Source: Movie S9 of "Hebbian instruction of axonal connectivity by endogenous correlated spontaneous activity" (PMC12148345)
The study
The authors image the superior colliculus (SC) of awake, head-fixed neonatal mice before eye opening, recording spontaneous retinal activity and single retinal ganglion cell (RGC) axons, and ask how this activity relates to the shaping of axon branches.

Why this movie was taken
It belongs to the test of NMDA receptor blockade. The mouse (P8 to P9) received the NMDA receptor blocker MK-801 intraperitoneally, 30 min before imaging. Two-photon calcium imaging, two panels of the same field. Left: GCaMP6s (green), activity of a single sparsely labelled RGC axon. Right: jRGECO1a (magenta), activity of the bulk-labelled RGC axon population. Brightness is ΔF/F, 0 to 0.3. The white outline in the first frame is presumably the traced axon arbor; it is absent in the last frame. Orange circles mark the central region of interest. R, C, M, L: rostral, caudal, medial, lateral. Recorded at 5.08 Hz, played at 5x; no clock or scale bar is visible in the frames supplied.

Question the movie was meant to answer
Under MK-801, what is the relationship, if any, between the single axon's activity and that of the surrounding axon population?

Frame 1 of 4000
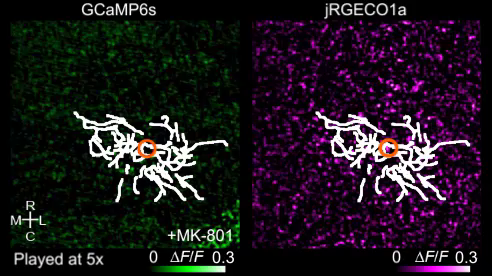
A retinal ganglion cell (RGC) axon ends in the superior colliculus as a bushy arbor, here traced as dense branches on the medial, lateral and caudal sides of the central region, with a few longer outlying ones. Gaps in the tracing probably mark where branches leave the imaging plane. Other RGC axons share this territory, and together they form the retinal map: position in the colliculus stands for position in the retina. Before eye opening, retinal waves drive neighbouring RGCs in near-synchronous bursts. Spikes reaching the terminals open voltage-gated calcium channels, so GCaMP6s reports this one axon's firing and jRGECO1a that of the surrounding population.

Terminals release glutamate onto collicular neurons, whose NMDA receptors can detect coincident input and, in other work, help refine arbors. MK-801 blocks these receptors. If it acts mainly downstream of retinal firing, waves and axon-population synchrony should survive; effects on the retina or on presynaptic NMDA receptors are also possible, since the drug is systemic.

The population is now between waves: jRGECO1a shows only scattered speckle, mostly noise, with no coherent active band. GCaMP6s is also low outside the tracing, apart from a weak caudolateral patch of uncertain origin. The tracing hides the axon's own signal, so its silence is only presumed.

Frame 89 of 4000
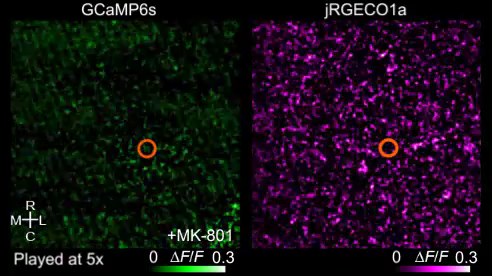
The axon and its neighbours are both still at rest. With the tracing gone, the arbor's territory can be read directly: GCaMP6s shows no branch pattern there, only weak grain, which supports the silence presumed earlier, at least for this moment. jRGECO1a stays scattered speckle with no advancing band or sustained patch, and its slightly denser grain now is within the flicker seen since the start. The weak caudolateral GCaMP6s patch comes and goes without spreading into the arbor, so it is not evidence that this axon fired.

This pause lasts roughly 17 s if each movie frame is one imaging frame. In other work, waves at this age arise mainly from cholinergic starburst amacrine cells and are separated by quiet periods of tens of seconds or more, as recently active retina recovers. A gap this short is therefore ordinary and does not show that MK-801 has suppressed waves. Shared silence also says little about synchrony, which needs a wave to test it.

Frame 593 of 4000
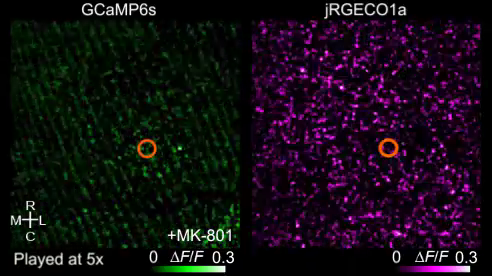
Both the single RGC axon and its neighbours stay at rest, so nothing yet tests their relationship. GCaMP6s does not fill the arbor as an invading spike burst would. One bright point just lateral to the central region could be calcium entering a single bouton, but it is one spot at one moment, so noise is as likely. The caudolateral patch still waxes and wanes in place. jRGECO1a remains unpatterned speckle, with no band of co-active axons.

The silence is continuous for about 100 s at 1.4 s resolution (assuming one movie frame per imaging frame): no group of axons large enough to stand out from the speckle rose, and the arbor stayed at its resting level. A wave crossing this patch of colliculus takes seconds and the indicators need a few more to fall back, so one would not have slipped by unseen. In other work cholinergic waves are separated by tens of seconds [PMC4256014], so a gap this long is at the quiet end but not extraordinary. Without an untreated recording of the same axon it cannot show whether MK-801 spared, reduced or desynchronised retinal firing.

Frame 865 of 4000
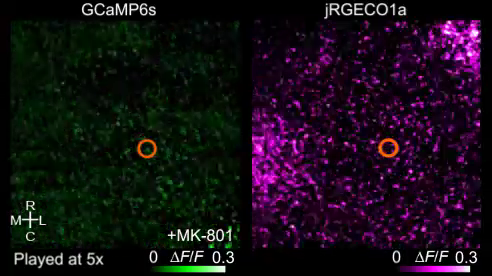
Groups of neighbouring RGC axons are now firing together, so coordinated population activity can still reach the colliculus under MK-801. The first sign is weak: about 10 s ago (at one movie frame per imaging frame) jRGECO1a began to rise at the caudomedial corner and then crept rostrally along the medial edge. In the last 2 s or so it has grown into a broad medial territory, while a separate, stronger territory has appeared at the rostrolateral corner. Because the axons are laid out as a retinal map, the slow creep followed by a surge suggests that a few retinal cells fired first and then recruited a larger neighbourhood. The rostrolateral territory could be a second wave or part of one front running mostly outside the field.

The single axon stays quiet: GCaMP6s shows no branch pattern, and the population around the central region remains at speckle level. That fits an RGC whose patch of retina is not yet, or not at all, recruited. It is a first hint of spatial matching, but the real test is activity reaching the arbor itself.

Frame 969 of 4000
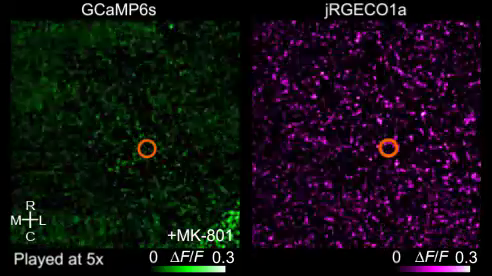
Retinal waves are travelling through the RGC axon population under MK-801. The medial territory expanded toward the central region within about 3 s, then faded over most of its area, leaving weaker rostral and caudal parts. The rostrolateral territory swept medially along the rostral edge, met the rostral remnant of the medial one by about 8 s, and died out rostromedially by about 15 s (at one movie frame per imaging frame). Successive neighbours firing and falling silent is what a wave crossing the retinal map should produce. Separate starts and different directions favour two fronts that merge, though a shared origin outside the field remains possible.

The single axon showed no clear response: GCaMP6s never outlined the arbor. The medial wave did reach up to about a fifth of the traced arbor, on its medial and caudomedial side, yet these branches stayed dim. Spikes start at the soma and normally invade the whole arbor, so activity among the neighbours of a few branches need not light them; this RGC's soma probably lay beyond the wave's edge, or was not recruited.

The caudolateral GCaMP6s patch brightened and persisted without a jRGECO1a counterpart. Another labelled process or tissue movement could explain it.

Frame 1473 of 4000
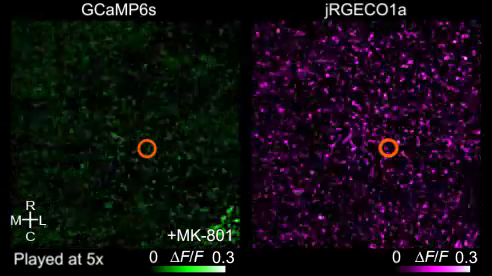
The axon population has returned to rest after the waves, and the single RGC axon stays quiet with it. Throughout roughly 100 s (assuming one movie frame per imaging frame), followed at 1.4 s resolution, jRGECO1a shows no coherent active territory, only speckle, and GCaMP6s never fills the arbor. No wave slipped through this gap. The recently active retina may be refractory at first, but recovery in other work takes about a minute [PMC4256014], so the later part of the pause probably reflects that no wave happened to start nearby. It cannot show whether MK-801 changed wave frequency.

Just medial to the central region, a few faint thread-like segments appear in jRGECO1a, with a weak streak nearby in GCaMP6s. They could be axon branches with slightly raised calcium, but a small tissue shift or signal leaking between channels could produce the same pattern, so this is not evidence of co-firing.

The caudolateral GCaMP6s patch brightened, vanished and partly returned, still without a jRGECO1a counterpart, so its earlier persistence was temporary and its source remains unclear.

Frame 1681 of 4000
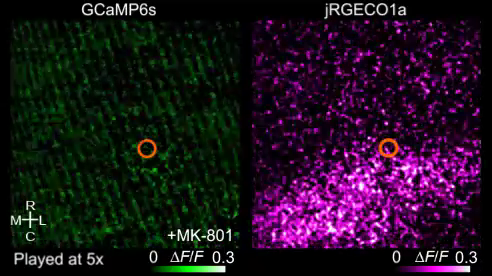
A new retinal wave has entered this part of the map from the caudal side and is much larger than the earlier ones, so MK-801 has not prevented broad recruitment of RGC axons. jRGECO1a first rises at the caudal edge about 4 s ago (at one movie frame per imaging frame), then spreads rostrally until it lights a wide band from the caudomedial corner to the lateral side. Its rostral edge now lies at the central region, and neighbouring axons rostral to it remain at rest. The caudolateral corner stays dim throughout, so axons there were hardly recruited rather than already recovering.

The band already covers about 60% of the single axon's traced arbor, mainly its caudal branches, yet GCaMP6s averaged over the arbor is still at its resting level. A faint cluster of points just caudal to the central region is no different from the grain seen while the population was quiet, and field-wide striping is an imaging pattern. The caudal branches thus sit among active neighbours before their own axon visibly fires, as expected if this RGC's soma lies farther along the wave's path, although slow indicator rise could hide the first spikes.

The caudolateral GCaMP6s patch faded before this band appeared, further evidence that waves do not drive it.

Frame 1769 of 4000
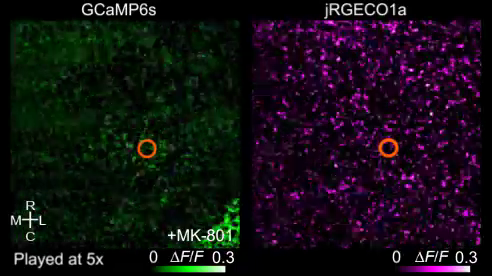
The single RGC axon has now fired with its neighbours: a wave passing over its territory under MK-801 recruited it. The band of jRGECO1a activity swept from caudal to rostral (nasal to temporal in retinal map terms), covering the central region about 3 s after the previous frame, peaking rostrally by 9 s and gone by 17 s (at one movie frame per imaging frame). GCaMP6s rose just after the band reached the arbor, first above rest at about 1.5 to 3 s and strongest at about 7 s across branches around the central region, then decayed while the wave continued rostrally. Because GCaMP6s stayed confined to the arbor, leakage from the other channel is unlikely. All parts of the arbor rose together, within about half a second, while the band took about 3 s to pass from the neighbours of its caudal branches to those of its rostral ones; that is what spikes from one soma should do.

The axon's signal peaks nearly 3 s after the local population and falls slightly later, but it is no longer lasting (about 6 s against 7 s at half height). It is therefore a delayed response rather than prolonged firing; slow GCaMP6s kinetics could account for the delay.

So this axon was active when its map position was, and blocking NMDA receptors did not abolish that match, though one wave cannot show whether it is weakened. The caudolateral GCaMP6s patch grew as the wave left, without a jRGECO1a counterpart, so its source remains unclear.

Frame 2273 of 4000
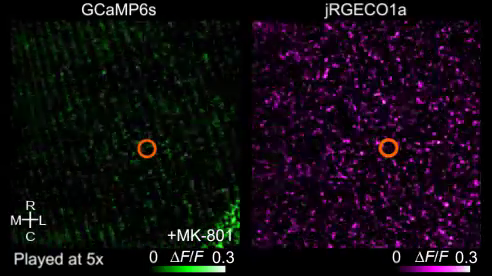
The RGC axon population has gone quiet after the large wave, and the single axon has settled with it. Over about 100 s (assuming one movie frame per imaging frame), followed at 1.4 s resolution, jRGECO1a shows only speckle, with no co-active territory, and GCaMP6s never rises above rest across the arbor. GCaMP6s keeps a faint grain around the central region for the first half minute or so, then loses any arbor-like pattern. Slow calcium clearance could contribute early on, but the grain is close to noise and is not evidence of new firing.

The start of the pause fits the refractoriness that follows broad recruitment, which in other work recovers over about a minute [PMC4256014]; the rest is longer than refractoriness alone need impose. Shared silence is compatible with the match seen during the wave, but adds no second test of it under MK-801.

The caudolateral GCaMP6s patch nearly disappeared, then brightened again while the population was at rest. Its earlier growth as the wave left was therefore probably coincidental; an unrelated labelled process or tissue movement remains possible.

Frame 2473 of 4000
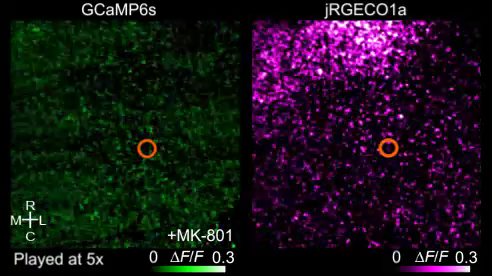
A new retinal wave has entered the map from its rostromedial corner under MK-801, while the single RGC axon shows no clear response. jRGECO1a first rises in that corner about 4 s ago (at one movie frame per imaging frame), then spreads laterally along the rostral edge and down the medial side; the rostral edge is now strongest and the corner itself is already dimming. The front is therefore heading laterally and caudally across the retinal map. The large wave crossed this rostral territory about 140 s ago, so its retinal cells have evidently recovered enough to fire together again.

The wave's edge stops short of the central region, and neighbouring axons there remain at rest. GCaMP6s is slightly raised across the whole field, including territory where the population is silent, so this is probably background drift or movement rather than spikes in one arbor. The axon's silence outside the wave fits spatial matching, but the stronger test comes if the wave reaches it.

The caudolateral GCaMP6s patch returned and vanished before the wave appeared, again independent of it.

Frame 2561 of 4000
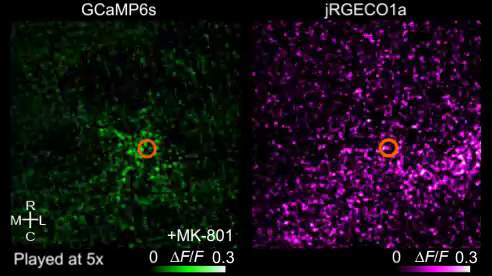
The single RGC axon has fired with its neighbours a second time under MK-801, now in a wave travelling the opposite way. The jRGECO1a band swept from rostral to caudal (temporal to nasal in retinal map terms), reached the central region by about 9 s, peaked there and just caudally near 12 s, and now leaves weak caudal and lateral activity. The axon stayed silent while the wave crossed rostral territory. GCaMP6s then appeared across the arbor between about 9 and 12 s and is now fading.

The branches lit together rather than following the band, as expected if spikes from one soma invade the whole arbor. Because the band already overlapped the rostral and medial side of the arbor at 9 s without a clear response, the soma's map position probably lies at or slightly caudal to the central region. Recruitment by waves from both directions makes a chance match less likely: place-matched firing persists with NMDA receptors blocked, though any weakening would need untreated comparison.

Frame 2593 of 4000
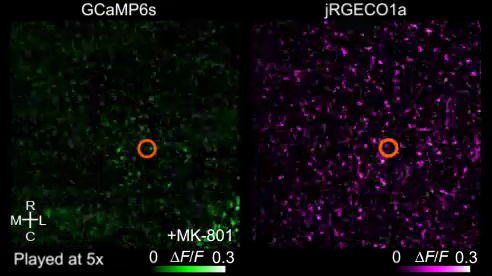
The wave is ending, and the single RGC axon falls silent with its neighbours. Axons just caudal to the central region are still weakly active about 2 s after the previous frame (at one movie frame per imaging frame). jRGECO1a then fades largely in place, lasting longest at the lateral edge, and is down to speckle by about 5 s. The front had already reached the caudomedial border, but at less than half its strength farther rostrally, and the caudolateral corner was never clearly recruited. The wave thus weakened as it crossed the caudal map, with no further advance now, perhaps because it met retina still refractory from activity outside the field, or because too few cells were left to recruit the next ones.

GCaMP6s shrinks toward the central region and leaves a faint arbor-like grain at about 4 s, then only isolated points. This looks like calcium clearance and slow indicator decay, with no sign of a second burst. The axon's activity therefore stayed tied to one wave passage under MK-801.

The caudolateral GCaMP6s patch returns as the wave leaves, as it did after the large wave, so coincidence is a little less secure. However, it also brightens at rest, and a faint rise along the caudal edge makes tissue movement plausible.

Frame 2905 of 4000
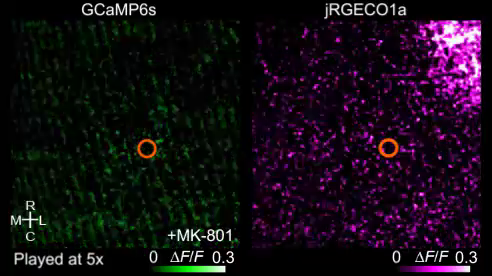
A new retinal wave has reached the rostrolateral part of the map under MK-801, while the single RGC axon shows no clear response. jRGECO1a is strong and compact there, and rose within the last 3 s (at one movie frame per imaging frame). Axons around the central region remain at rest, and GCaMP6s shows only weak grain and field-wide striping.

Two smaller groups fired earlier in this interval. From about 5 to 12 s after the previous frame, axons at the caudal edge were active, the group shifting medially as it faded; it could be a small separate wave or the previous one re-entering from outside the field. Then, about 18 to 9 s ago, a compact group entered at the lateral edge just caudal to the level of the central region, spread a short way toward the centre and died out. It lay under nearly 30% of the traced arbor, around the lateral branches, yet GCaMP6s stayed at rest over the whole arbor. Activity among the neighbours of some branches is thus not enough to make this axon fire; its soma's patch of retina has to be reached, which supports spatial matching.

The caudolateral GCaMP6s patch was brightest while the whole population rested, was fading as the lateral group fired and was gone before the present wave, weakening any link to waves.

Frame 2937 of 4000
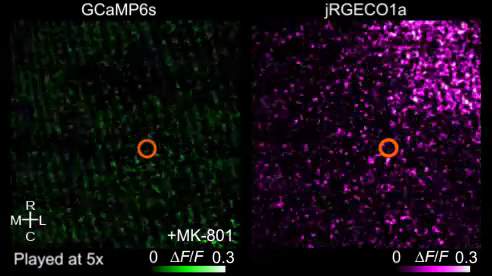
The wave stalls before reaching the single RGC axon's map position, and that axon stays silent while its rostrolateral neighbours fire. The jRGECO1a territory spreads medially and caudally for about 3 s (at one movie frame per imaging frame), stops rostrolateral to the central region, then dims largely in place by about 6 s. This pattern suggests that recruitment of new RGCs has ceased here and calcium is being cleared from terminals already active.

Refractory retina could explain part of the halt. Along the lateral side the wave stops where the small lateral group fired only about 15 s before, well inside the refractory time reported for cholinergic waves [PMC4256014]. Toward the centre the case is weaker: axons there last fired 70 to 75 s ago, but the rostrolateral axons that just fired again had rested scarcely longer, about 75 to 80 s. Too weak a drive at the front, or some other barrier, may have stopped it there, and the wave could continue outside the field.

GCaMP6s shows only faint points and striping, with no arbor-wide rise. Strong activity nearby is therefore not enough to recruit this axon, whereas both waves that swept through the centre did. This supports spatially specific matching under MK-801, without showing whether it is weaker than in untreated animals.

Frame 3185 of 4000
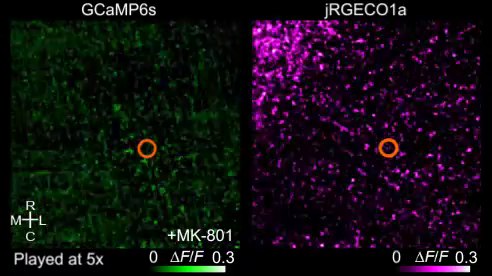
A new retinal wave has recruited RGC axons in the rostromedial part of the map under MK-801, while the single RGC axon shows no clear response. jRGECO1a is strong in this corner, where only speckle was visible about 8 s earlier (at one movie frame per imaging frame). The halted rostrolateral wave had faded within about 8 s of the previous frame, and no coherent territory appeared at the moments sampled over the next 30 s or so.

The active axons lie medial to where that wave stopped. Their territory was last seen strongly active in the wave about 140 s ago, so their retinal cells have probably had longer to recover. Refractoriness may thus steer each new wave into rested retina, although one moment shows neither origin nor direction.

Axons around the central region remain at rest. GCaMP6s grain thickened somewhat around and caudolateral to it during the pause, but too weakly and diffusely to show firing. The arbor's quiet again fits spatial matching, unless the wave reaches it.

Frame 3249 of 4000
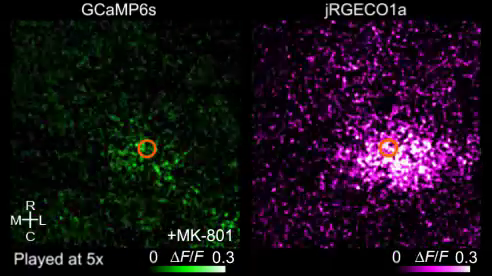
The single RGC axon fires with its neighbours for a third time under MK-801, again when a wave reaches its own map position. jRGECO1a activity spreads from the rostromedial corner as an oblique band, strongest rostral to the central region at about 4 to 7 s (at one movie frame per imaging frame). At its medial end a limb runs down the medial edge to the caudomedial corner by about 7 s and fades there. At the centre the front slows sharply: it crosses the rostral map in a few seconds, then takes about 5 s to pass the central region, where population activity holds at half strength while the rostral band fades. By 12 s a compact group at and just caudolateral to the centre fires strongly.

GCaMP6s stays at rest until this focal rise, then branches around the centre light together from about 11 s. At about 7 to 8 s the band already lay over half the traced arbor, mostly its rostral and medial branches, without a response, supporting a soma position at or slightly caudal to the centre.

Propagation therefore slowed rather than failed, as if the retina at this position were harder to recruit. The band also overlapped rostrolateral territory active about 60 s earlier, which weakens my suggestion that refractoriness steers waves around it. The caudolateral GCaMP6s patch brightened as the arbor began to respond, without a local jRGECO1a counterpart.

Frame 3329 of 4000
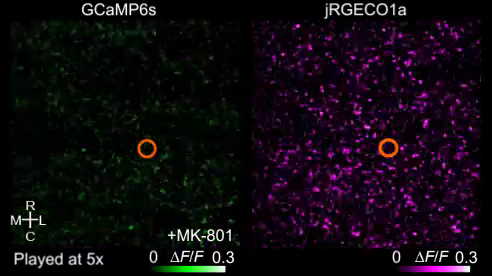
The wave that recruited the single RGC axon crosses the caudal map before dying out, and the axon responds only around its passage through the arbor. From the group near the centre, jRGECO1a activity spreads to the lateral edge within about 3 s (at one movie frame per imaging frame), forms an oblique band into the caudal map by about 5 s, concentrates caudomedially by 10 to 11 s and is speckle by 16 s. The focal burst was thus the slowed front picking up strength again, though a new wave beginning there cannot be excluded. The extreme caudomedial edge, which fired with the medial limb about 15 s before, is recruited only weakly this time, as partial refractoriness would predict.

GCaMP6s peaks across the branches at about 3 s, when the centre is already dimming, and largely fades by 10 s while caudomedial axons remain active. This delay of nearly 3 s matches the axon's earlier responses, and the response lasts about 6 s as they did. Slow indicator kinetics and the soma's own map position therefore explain it better than prolonged firing. The third response thus reinforces place-matched firing under MK-801.

The caudolateral GCaMP6s patch fades with the arbor this time, yet its local population was never clearly recruited.

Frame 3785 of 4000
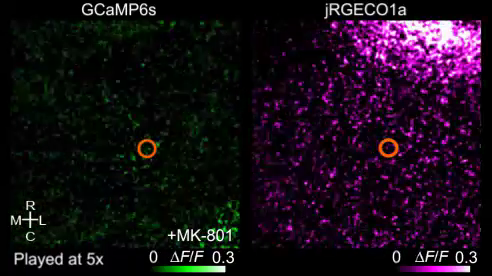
A new retinal wave has entered the rostrolateral map under MK-801, while the single RGC axon shows no clear response. After the previous wave the population stayed quiet for roughly 80 s (at one movie frame per imaging frame, followed at 1.4 s resolution), with no wave passing. About 4 s ago jRGECO1a began to rise along the rostral edge, in its middle and lateral parts together, and it has since grown strongest at the rostrolateral corner. A front that appears along the edge in this way has probably come in from retina mapped rostral to the field and is moving caudally. Wave activity last overlapped this territory about 105 s ago, so its retinal cells have had time to recover.

The strong territory stops well short of the central region. jRGECO1a grain is slightly denser beyond it, but without a coherent band there. GCaMP6s shows one faint thread rostromedial to the centre, too little for an arbor-wide spike burst. A rise in GCaMP6s midway through the pause was striped and field-wide, so it was drift or movement, not firing. The arbor's silence again fits spatial matching, unless the wave reaches it.

The caudolateral GCaMP6s patch has returned, again beside quiet local axons.

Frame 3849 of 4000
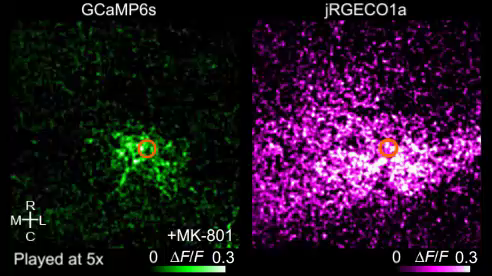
The single RGC axon fires with its neighbours for a fourth time under MK-801, again when a wave reaches its own map position. From the rostrolateral map, the jRGECO1a band sweeps caudally, nearing the central region by about 6 s and covering it by about 8 s (at one movie frame per imaging frame), while rostrolateral axons fall silent behind it. Medial axons join by 8 s after weak rostromedial activity, perhaps a second front merging.

GCaMP6s stays at grain level as the band first covers the centre, begins to rise just caudal to it by about 10 s, and fills the branches by 12 s, when population activity peaks just caudal to the centre. This delay supports a soma position slightly caudal to the centre, though slow indicator rise contributes: as before, the axon peaks nearly 3 s after the population at the centre.

This wave crosses the centre about 115 s after axons there last fired, whereas the rostrolateral wave that stalled came after little more than 70 s. Longer recovery could help, but that stalled wave had recruited axons rested no longer than those it failed to reach, so refractoriness is only part of the explanation. The caudolateral GCaMP6s patch vanishes before the arbor responds, again independent of it.

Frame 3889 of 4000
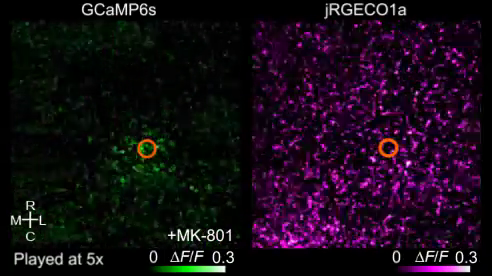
The wave leaves the single RGC axon's map position and moves on caudomedially, and the axon falls silent behind it. jRGECO1a activity is still strong just caudal to the central region at about 1.4 s (at one movie frame per imaging frame), is concentrated toward the caudomedial corner by 4 s, and leaves only a weak remnant at that edge by 8 s. The wave therefore probably runs out of the field while fading.

GCaMP6s stays bright across the branches to about 1.4 s, then dims throughout the arbor, leaving faint grain around the centre. Caudomedial firing does not rekindle it, so this looks like calcium clearance and slow indicator decay after one burst lasting about 6 s, as in the three earlier responses. In all four clear passages through the centre, from different directions, the axon responded only around its own position: place-matched firing survives MK-801, though its strength needs untreated comparison.

The caudolateral GCaMP6s patch stays weak, with only a few points, while the wave passes beside it.

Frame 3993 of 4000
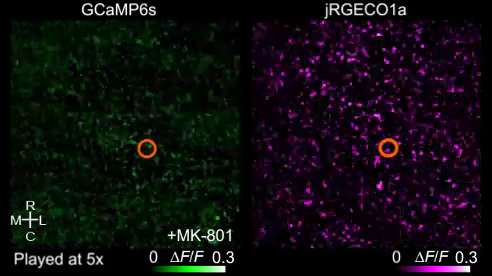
The RGC population returns to rest and the single axon rests with it, so the movie ends with no firing out of step with the neighbours. The caudomedial jRGECO1a remnant is gone by about 3 s (at one movie frame per imaging frame), and only speckle appears at the moments sampled over the remaining 17 s or so. GCaMP6s loses its grain around the central region equally fast, as expected once calcium is cleared and the indicator unbinds. A later faint GCaMP6s haze spans the field without picking out branches, so it is probably drift or movement.

The caudolateral GCaMP6s patch flares at about 3 s beside quiet local axons, then disperses. It has now followed several waves, so body movement around waves is possible, but its appearances at rest still argue against a fixed link.

Overall, this axon fired when waves reached its map position and stayed quiet when they did not. Under MK-801 its place-matched firing therefore persists, suggesting that any effect of the blocker on branch shaping acts downstream of this firing. The movie does not test branch changes.

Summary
Each retinal ganglion cell (RGC) axon ends as an arbor in a collicular map of the retina. Retinal waves make neighbouring RGCs fire in turn, and spikes raise calcium in their terminals. jRGECO1a reports the population and GCaMP6s the single axon. Times assume one movie frame per imaging frame.

Under MK-801 the population was silent for up to about 150 s between waves. At about 160–185 s, waves near the medial and rostral edges touched up to a fifth of the arbor without a clear response. A large caudal-to-rostral wave then recruited the axon, with GCaMP6s peaking at about 338 s. A rostral-to-caudal wave recruited it again, peaking at about 500 s. Small groups fired caudally at about 515–522 s and laterally at about 554–562 s, the second beside the lateral branches, and a rostrolateral wave stalled at about 575 s; the axon stayed silent in all three. A wave entering rostromedially at about 626 s slowed at the centre, then surged on; the axon peaked at about 642 s. A wave from the rostrolateral side recruited it at about 758 s. Both signals were at rest by the end.

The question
Under MK-801, the axon fired with the population when waves occupied its own map position, and showed no clear response when they stayed elsewhere. Frames 1769, 2561, 3249 and 3849 show the four responses, to waves from different directions; frames 865, 2905 and 2937 show nearby waves without one, and frames 1473 and 3993 shared rest. Every arbor-wide response coincided with a wave over the centre, and every wave over the centre brought one. The axon's trace follows the central population with a correlation of about 0.9 once a delay of nearly 3 s is allowed; display brightness limits this value. An axon in the paper's companion movie without the drug (S2) gives about 0.9 at a delay of about 1.4 s. The movie therefore answers clearly, for this axon, that place-matched firing persists. Whether the match is subtly weaker or slower stays open, with one axon per condition. It does not test branch changes, nor confirm that the drug blocked the receptors.

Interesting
1. Spikes from one soma fill the arbor together, within about half a second, whereas the wave reaches its branches' neighbours seconds apart. Rostral branches lit 6 to 8 s after their neighbours in waves arriving rostrally (frames 2561 and 3249) but under 1 s after in the wave arriving caudally (frame 1769); caudal branches showed the reverse, about 4 s against under 1 s. Since the mismatch changes sides with wave direction, indicator delay alone cannot produce it. Such local mismatch could mark misplaced branches. Fairly sure of the mismatch; its effect is a guess. Test: swap the indicators, map the RGC's receptive field, and track branches beside local correlations.

2. One wave stalled (frame 2937). Laterally it stopped where axons had fired about 15 s before, but toward the centre it failed to enter territory that had rested nearly as long as the axons it did recruit. Another wave slowed at the centre (frame 3249). Refractory retina could shape part of these paths. Low to moderate confidence. Test: map recovery times across many wide-field waves.

3. The caudolateral GCaMP6s patch repeatedly brightened without a jRGECO1a counterpart, mostly while the population rested. It could be another labelled process firing independently, or tissue movement. Low confidence. Test: image a structural label, correct for motion, and trace the process.

